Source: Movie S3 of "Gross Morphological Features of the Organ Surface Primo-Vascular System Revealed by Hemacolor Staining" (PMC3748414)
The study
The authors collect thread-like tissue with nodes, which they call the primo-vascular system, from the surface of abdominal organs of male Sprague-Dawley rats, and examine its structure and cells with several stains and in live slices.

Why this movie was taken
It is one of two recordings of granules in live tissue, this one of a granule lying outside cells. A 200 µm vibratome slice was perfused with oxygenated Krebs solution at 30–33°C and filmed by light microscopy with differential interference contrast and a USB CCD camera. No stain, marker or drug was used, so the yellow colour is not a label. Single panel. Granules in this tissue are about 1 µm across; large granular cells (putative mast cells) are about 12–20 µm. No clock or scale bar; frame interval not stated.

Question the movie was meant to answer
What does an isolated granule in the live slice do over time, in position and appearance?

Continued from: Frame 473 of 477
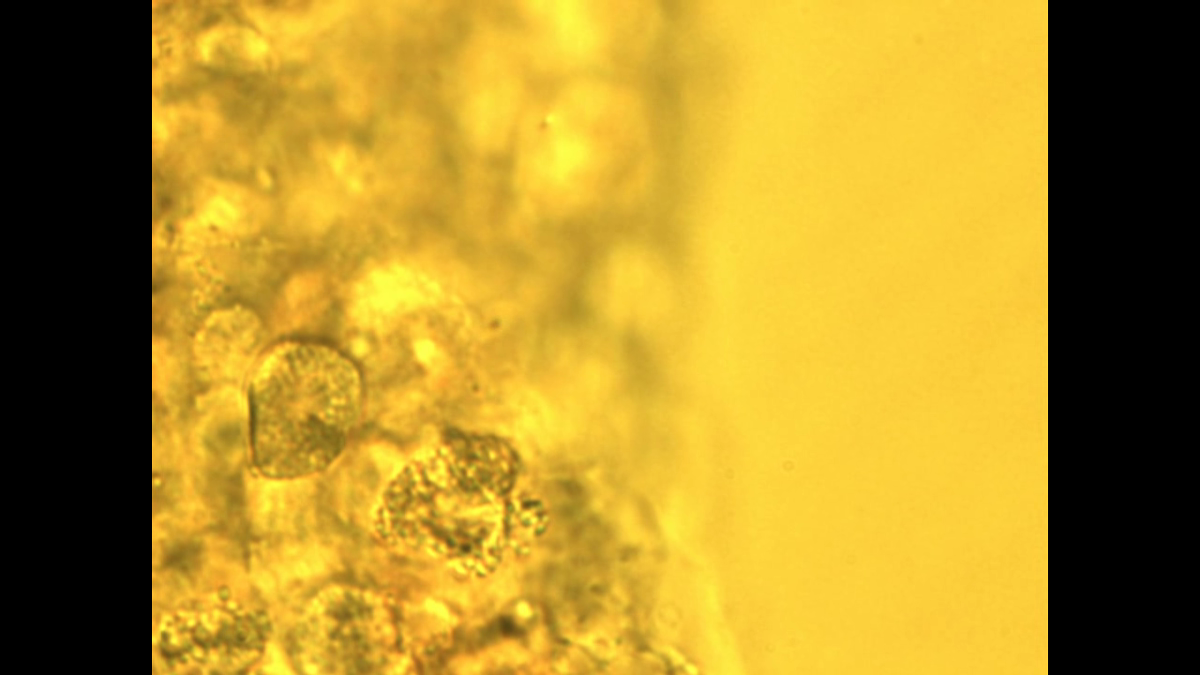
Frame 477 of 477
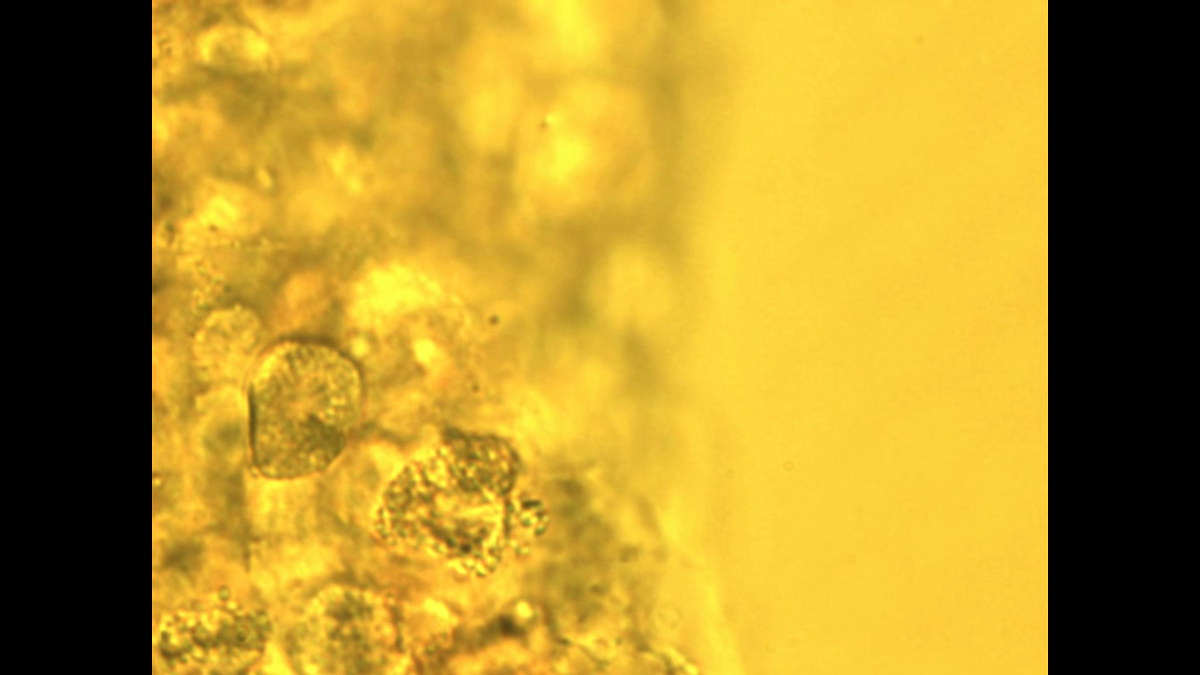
The free particle ends the movie as a compact body that has just taken another step. It moves about 3–4% of the intact cell's width away from the ragged granular cell, perhaps half a micrometre and near the resolution limit. Only one new image falls in this interval, so the frames cannot show whether it then rests. The second speck and both cells stay in place. The particle also turns rounder and darker, so the slight softening in the last interval was reversible and probably came from movement in depth.

Over the whole recording, the particle changes direction repeatedly and regains its contrast after each fade. Its mean squared displacement grows in proportion to elapsed images, as for free diffusion, with no need for active transport. Its net displacement away from the ragged cell is no larger than a random walk with the same steps often gives, so the track supplies no evidence of drift, though a weak one cannot be excluded. The particle neither dissolves nor swells lastingly, which fits a persistent mast-cell granule matrix but does not identify one. Neither neighbouring granular cell visibly released it.

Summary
The slice holds large granular cells, probably mast cells, with a particle of granule size moving in the gap between them. In other tissues, mast-cell granules keep a heparin-rich matrix that stays stable outside the cell for days (PMC13010460), so a released granule could behave like this durable body.

At frame 1 two specks lie close together. By frame 61 one has left, while the other stays, probably lodged in matrix or tissue. The free particle then wanders unevenly: toward the slice's edge by 181, back on itself by 241, farther from the ragged granular cell by 301, then mainly sideways, with an inward run by 418, an outward step by 440 and inward travel again by 473. It fades and recovers repeatedly, sometimes as a broad pale smudge (around 85–111 and 291), sometimes with a bright centre (around 150, 200 and 413–435), as expected from crossing the focal plane in both directions. The intact cell keeps its smooth boundary and the ragged cell its protruding cluster throughout; neither visibly releases granules. A brief change in all cells around 337–349 reverses by 351–353, so it was probably a depth shift. A third, deeper granular cell shows abrupt, granule-sized changes near frames 77, 106 and 164.

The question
The movie answers this partly. The isolated particle does not stay put: it ends about half the intact cell's width from its start, perhaps 6–10 µm (frames 1 and 477), after repeated reversals (241, 375, 440, 473). Its mean squared displacement rises in proportion to elapsed images for at least 30 distinct images, which is the signature of free diffusion. The rate would match a 1 µm body in warm saline if successive distinct images were about 0.1–0.2 s apart; that interval is not stated, so this is a consistency check. More than a third of random walks with such steps would end as far away, so no drift needs to be invoked, though a weak or variable one is not excluded. The particle's appearance changes reversibly, with no lasting dissolution or swelling (334, 440, 466, 477). The movie does not show what the particle is or where it came from.

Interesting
First, granules in the third cell change one at a time: a spot about 1–2 µm wide switches contrast within one or two images and stays changed (77, 106, 164). Granule fusion or exocytosis, rupture, or mechanical rearrangement could each do this. The changes are clear, their cause is not, and nothing is seen leaving. That cell lies more than three cell widths from the free particle, which was already present, so these events did not supply it. A pH-sensitive or avidin probe for released matrix, with calcium imaging, would test exocytosis.

Second, the free particle diffuses while the granules in the intact and ragged cells stay in place. In the companion recording of a granular cell, one cell's granules reshuffle continually and another's do not. Cytoskeletal crowding or a stiffened, dying cytoplasm could hold granules here. A membrane-impermeant dye, ATP depletion and cytoskeletal drugs would separate these. The fixed speck in the gap may likewise be bound to matrix or lodged; optical trapping could tell.

Third, the ragged cell keeps its coarse granules and protruding cluster beside a smooth-edged neighbour. This could be arrested degranulation, slicing damage or a different cell type; I cannot choose. Tryptase staining, calcium imaging and compound 48/80 stimulation would help.

